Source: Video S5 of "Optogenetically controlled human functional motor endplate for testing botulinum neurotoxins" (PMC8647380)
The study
The authors grow motor neurons derived from human induced pluripotent stem cells on top of immortalized human skeletal muscle cells (line AB1167c4), and test whether this coculture can be used to study botulinum neurotoxins.

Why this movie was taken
It is part of a drug test of the coculture, without toxin. Cells at day 15 were loaded with Cal520, a calcium dye (grey, brighter when calcium rises), added to the culture and not restricted to one cell type by genetics. One recording is basal (label "Coculture d15 Basal"); the other is after tubocurarine, which blocks acetylcholine receptors (150 µM; recorded about 30 min after addition, according to the figure legend). Spinning disk microscope, 37 °C. The methods give 1 min films with 300 ms between images; how the 280 frames of this file divide between the two recordings, and its playback speed, are not stated. No clock or scale bar is visible in the frames seen.

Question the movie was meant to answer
How does the calcium signal in the myotubes behave over time in the basal recording and in the recording after tubocurarine?

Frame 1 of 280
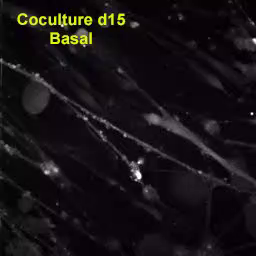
Motor neurons and skeletal muscle cells share this culture, and where they form working junctions, the neuron should drive the muscle. From other work, a firing motor axon releases acetylcholine, which opens nicotinic receptors and depolarizes the myotube. Its voltage sensors then trigger ryanodine receptors, and the sarcoplasmic reticulum releases calcium, which makes the fibre contract and which Cal520 reports. Tubocurarine competes with acetylcholine for those receptors, so the later recording asks how much myotube calcium activity needs this transmission; activity generated by the muscle itself should survive the block.

In this basal frame most cells are dim, so no widespread calcium rise is under way. Several faint, elongated, roughly parallel cells are probably myotubes at low resting calcium. One smooth, tapering cell stands out clearly above them along its whole visible length and may have been caught during a calcium rise. The long, thin, beaded strands that branch across the culture look more like neurites or neurite bundles, but Cal520 loads every cell type, so identity rests on shape alone. The brightest compact clumps may be dying cells or debris holding dye. A single frame cannot separate raised calcium from heavier dye loading or better focus, so whether any myotube is active will show only as its brightness changes over time.

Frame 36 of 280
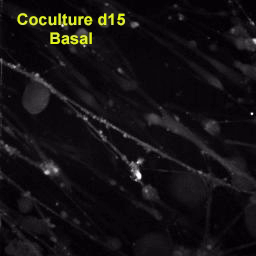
The tapering cell, probably a myotube, fires brief calcium transients. It is raised in frame 1 and back near rest by frame 3, fires again over frames 18 to 20, is low at 21, and makes a smaller rise at 35 and 36. At frame 19 the rise fills its whole length at once, together with a side branch and a thin extension toward a round body near the label, as expected if a muscle action potential triggers store release throughout a long, branched myotube. The fall within a frame or two probably reflects SERCA pumps returning calcium to the store, with calcium buffering.

The broad cell touching its far end is far busier, with about 12 rises in 36 frames, most lasting one frame; it is low when its neighbour peaks at 19 but rises with it at 35. The small cell further up fires at least five times between frames 13 and 27. A large, faint round cell flashes at 21, and an elongated cell at the culture's left edge at 22 and 28. The main neurite-like bundle and bright clumps show no flashes, which argues against focus or illumination changes.

Cells in contact but on different schedules are not sharing one synchronous drive. Separate motor axons or activity generated by each cell could both explain this. No contraction is evident.

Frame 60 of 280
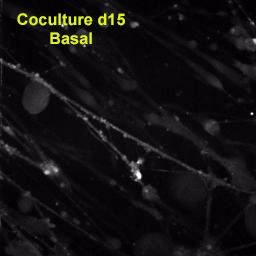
The tapering myotube-like cell fires again at frame 49, a full-length transient that is over by frame 50. After rises at about frames 1, 20 and 35, this continues a slow, loosely regular series 13 to 19 frames apart, so each release is brief and separated by long rests. Such one-frame events need every frame to be followed.

The broad cell at its far end keeps up a much faster series, with about nine rises between frames 37 and 59. The small cell further up fires at 40, 44, 49, 52 and 55. Each drop within a frame or two implies rapid calcium removal, probably by SERCA if this is muscle. A compact round body beside the brightest clump, at the end of a thin process, flashes at 37 and again at 43 and 44. A bead on a strand at the culture's left edge flashes at 48 and again at 60; it could be neuronal, but its identity rests on shape.

The tapering, broad and small upper cells all rise at frame 49. With the broad cell firing so often, some overlap is expected by chance, so this is weak evidence for shared drive. Activity remains mostly local; whether nerve or muscle starts it is still open.

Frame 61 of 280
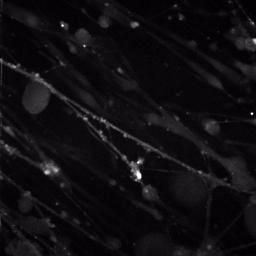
The culture shows no new large calcium event across this single-frame step, but several cells are caught between events. The tapering myotube-like cell is at rest, as it has been since its transient at frame 49. A small cell beside the clump at the culture's upper right edge loses about a third of its signal, the falling side of a rise present at frame 60, and the bead on the left-edge strand is still raised from the same moment. The broad cell brightens slightly, which in a cell this active could be the start of another rise. The main neurite-like bundle keeps its signal.

The rounded bodies and faint elongated cell now visible in the upper left were covered by the label, so their appearance is not activation. They can now be followed more reliably.

The label's loss does not by itself show that tubocurarine is present. The same cells and strands keep their positions and the cells are still active, which fits a continuing basal recording.

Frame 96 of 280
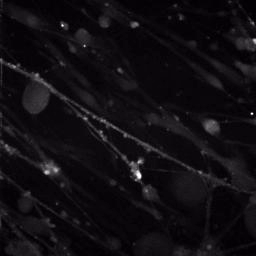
Many cells are active now while the tapering myotube-like cell rests throughout. The broad cell at its far end makes eight rises between frames 62 and 89, each gone within a frame or two. When it fires, as at 67 and 89, a thin line brightens with it and runs back beside the tapering cell far up the culture. The broad cell is therefore probably the thick part of a long myotube, and its calcium rises along a great length while the myotube it touches stays dark. That fits two separate membranes with little electrical coupling.

The elongated cell uncovered in the upper left, also muscle-like, joins in with about seven clear transients, several only three or four frames apart from frame 85. The large, faint round cell beneath the main bundle's far end flashes at 63, 72, 77, 83 and 89, and the small upper cell at 78, 85 and 89. A small rounded cell above the tapering cell fires for the first time, at 95 and 96; its shape leaves its identity open. If these cells are muscle, store release followed by pumping would explain such brief cycles.

The main neurite-like bundle shows no matching flashes, but dye signal in such thin processes could miss axonal firing, so nerve drive remains possible.

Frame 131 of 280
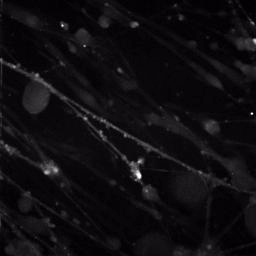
The basal culture is busy, and the tapering myotube-like cell ends its long rest. After about 60 quiet frames it makes a small rise at 110 and a full-length transient at 114, as large as its early ones and lasting one frame. Its branch, its thin extension and the round body at that extension's end light with it, so the whole probably belongs to one long, electrically continuous myotube. The release machinery had therefore stayed capable during the pause.

The small rounded cell fires three separate transients, at 113, 119 and 129, each rising within one frame and clearing over one to three. A faint process brightens with it, which fits a neuron or a thin muscle cell. The broad cell fires about 12 times more, including at 114 together with the tapering cell. The elongated upper-left cell repeats every two or three frames until about 119, then rests. The large round cell flashes at 100, 104, 109, 114 and 122, and an elongated left-edge cell at 111 and 112.

The coincidence of neighbours at 114 could mean a shared nerve burst, but cells this active will sometimes overlap by chance. These cells keep their positions and keep firing, so there is no sign of receptor block.

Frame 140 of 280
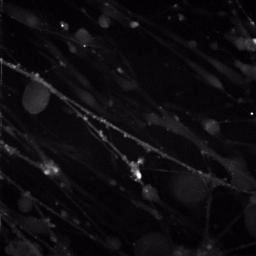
The basal recording ends with cells still firing. The broad myotube-like cell fires at frame 132, with its long thin extension lighting beside it, and again more weakly at 135. The small upper cell fires at 134, and the bead on the left-edge strand at 138. The tapering myotube-like cell, the elongated upper-left cell and the small rounded cell show no transient in these frames, which is within the range of their earlier pauses.

The large, faint round cell beneath the main bundle's far end flashes at 134 and is back near rest at 135. Its whole body brightens while the bundle beside it does not, and it has made the same one-frame flash many times before, so this is a calcium transient rather than a shift in focus. It clears as quickly as the myotube-like cells do.

Activity is thinner here than in the preceding frames but has not stopped. The broad cell's longest quiet stretch so far is only about eight frames, which makes it the most useful cell for recognizing receptor block; the tapering cell, which has rested for about 60 frames between events, is less so.

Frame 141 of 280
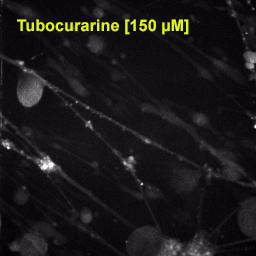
The culture has now been in tubocurarine for about 30 minutes, so the jump from frame 140 is a gap between recordings, not a calcium response, and frames 1 to 140 were the basal record. The drug should by now occupy nicotinic receptors on the myotubes and block most transmission from any working junctions.

The same cells survive: the tapering myotube-like cell, the broad cell at its far end and the small rounded cell keep their relative positions, so each can be compared with its own basal activity. The tapering cell shows no obvious strong calcium rise, but one frame cannot show whether transients have stopped.

The oval body pressed against the main neurite bundle, a different one from the large round cell that flashed before, is about twice as bright, and granular clusters at the lower edge are brighter too, while the main bundle looks thinner with different beads. Stress, dye redistribution or neurite remodelling could contribute, but the field has shifted and the focal plane probably has too, so I would not attribute these differences to tubocurarine.

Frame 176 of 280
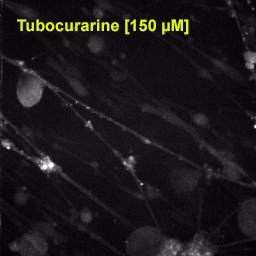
Under tubocurarine the muscle-like cells stay at steady, low calcium, as expected if their transients needed acetylcholine receptors. The broad cell at the tapering cell's far end shows no rise from frame 141 to 176, whereas it never stayed low for more than about eight basal frames. The elongated upper-left cell, the small upper cell and the large round cell, all repeatedly active before, are flat too. If motor axons still release acetylcholine, the blocked receptors would leave the muscle membrane too little depolarized to trigger store release. The cells remain visible, so lost dye or detachment does not explain the silence.

The tapering myotube-like cell is also quiet, but it rested for about 60 frames in the basal recording, so 36 quiet frames say little about it yet. The small rounded cell is quiet as well; if it is a neuron, blocked neuronal nicotinic receptors or a chance pause could explain that.

The neurite-like strands and the oval body beside the main bundle show no flashes, so that body's greater brightness is sustained, not a transient. Steady strands cannot tell whether axons are still firing.

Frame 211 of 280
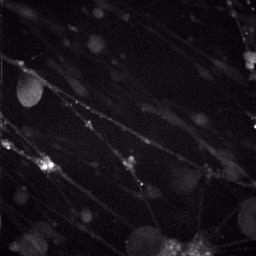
The muscle-like cells remain at resting calcium under tubocurarine, and no cell shows a transient between frames 176 and 211. The tapering myotube-like cell, the broad cell at its far end and the small rounded cell all hold near rest. The bodies that appear in the upper left were under the label, which has been removed; they are not activated, and the drug recording continues.

The silence now spans about 70 frames, which greatly strengthens the case for receptor block. The broad cell's longest basal pause was about eight frames, so it has outlasted it many times over. The tapering cell is weaker evidence, because it has only just passed its own basal pause of about 60 frames.

Blocked nicotinic receptors would keep the membrane below the threshold for store release, probably leaving the release machinery idle rather than damaged. However, nothing here tests whether the stores can still release calcium, so a change in the cells during the unrecorded half hour, or light damage, remains possible.

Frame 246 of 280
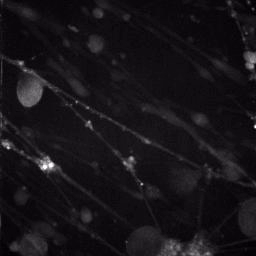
The muscle-like cells stay near resting calcium under tubocurarine, with no transient in any followed cell between frames 211 and 246. The tapering myotube-like cell, the broad cell at its far end and the small rounded cell show no rise, and the neurite-like strands show no flashes.

The silence now covers about 105 drug frames, well beyond the tapering cell's longest basal pause of about 60 and more than ten times the broad cell's of about eight. Chance gaps can no longer explain the broad cell's quiet, and this fits loss of acetylcholine drive.

Resting calcium does not climb either; the cells' signal only drifts down by a few percent, as it did in the basal recording and as bleaching would produce. The cells are therefore probably still pumping calcium out and holding their membranes intact. That argues against gross damage, but not against a quieter loss of activity between the recordings; only washout or direct stimulation of the muscle could separate that from receptor block.

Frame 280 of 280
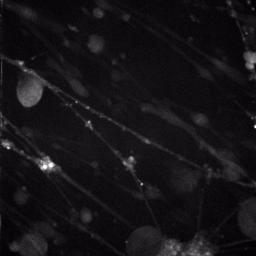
The muscle-like cells end the tubocurarine recording at resting calcium, with no transient in any followed cell from frame 246 to 280. The tapering myotube-like cell, the broad cell at its far end and the small rounded cell show no rise, and the neurite-like strands no flashes.

The two recordings are equally long, about 140 frames each. In the basal one a dozen or so cells fired, the broad cell about 40 times and the tapering cell six; under the drug, none visibly fires. The simplest reading is that the myotube transients needed acetylcholine from motor axons: with nicotinic receptors blocked, the muscle membrane probably never reaches the threshold for store release. Independent axons would then explain the different schedules, and activity generated by the muscle itself becomes less likely as its main source.

Basal firing continued to within a few frames of its end, so a steady decline does not explain the silence. The cells did go unrecorded for about half an hour, and no washout or untreated repeat is shown, so a loss of activity for another reason remains possible. A shift in focus could dim transients but is unlikely to hide them in cells that are still plainly visible.

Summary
In this coculture, motor axons can drive muscle by releasing acetylcholine. From other work, it opens nicotinic receptors, depolarizes the myotube and triggers calcium release from the sarcoplasmic reticulum; pumps then lower calcium again.

In the basal recording (frames 1-140), a dozen or so cells fired brief transients, mostly one to three frames long and on different schedules. The tapering myotube-like cell fired six times, at about frames 1, 20, 35, 49, 110 (small) and 114. The broad cell touching its far end fired about 40 times, never staying low for more than about eight frames. An elongated upper-left cell, a small upper cell and a large round cell fired repeatedly, and a small rounded cell at 95, 113, 119 and 129. Firing continued to the end: the broad cell at 132 and 135, the large round cell at 134.

In the tubocurarine recording (frames 141-280), the same cells remained visible at low calcium, with no transient in any of them. No contraction was evident in either recording. Real durations are uncertain because the playback speed is not stated.

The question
Basal myotube-like cells showed repeated, brief transients that filled long stretches of each cell, at very different rates from cell to cell. Under tubocurarine the same cells stayed flat for 140 frames, varying by no more than noise, whereas basal rises were about 20 to 170 percent. The silence outlasts the tapering cell's longest basal pause (about 60 frames) and is far beyond the broad cell's (about 8).

The movie describes the difference clearly and fits activity driven through acetylcholine receptors, probably by nerve-muscle transmission, although it shows neither junctions nor axonal firing. In a similar coculture, human myotubes without neurons did not contract and tubocurarine reversibly stopped contraction (PMC7599749). This paper's separate contraction recordings agree: bursts of movement appear before tubocurarine or tetrodotoxin and none after. Basal firing was not steadily waning, so simple rundown is less likely. Still, identity rests on shape, the focus shifted, about half an hour is unrecorded, and no vehicle control or washout is shown here.

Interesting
1. Touching muscle-like cells kept separate schedules: the broad cell fired dozens of times while the tapering cell rested for about 60 frames. They sometimes rose together (frames 35, 49 and 114), but no more often than chance predicts for such a busy cell. Separate axons and little electrical coupling could explain this. I am confident of the different schedules, unsure of the cause. Stimulating single axons, and dye-coupling tests, would help.

2. The small rounded cell fired four brief transients, seemed to have a thin process, and stayed quiet under the drug. It could be a neuron: tubocurarine also inhibits neuronal nicotinic receptors (PMC6319706), so part of the silence might arise in the neurons rather than at the muscle. Confidence is low, since its identity is unknown and it fired only late in the basal recording. Neuronal markers, a neuron-restricted calcium sensor and a muscle-selective blocker would test this.

3. An oval body against the main neurite-like bundle, and granular clusters near the lower edge, were brighter throughout the drug recording. Stress, dye uptake or a focal shift could explain this; confidence in a biological cause is low. Z-stacks, a viability dye and a vehicle control would distinguish them.

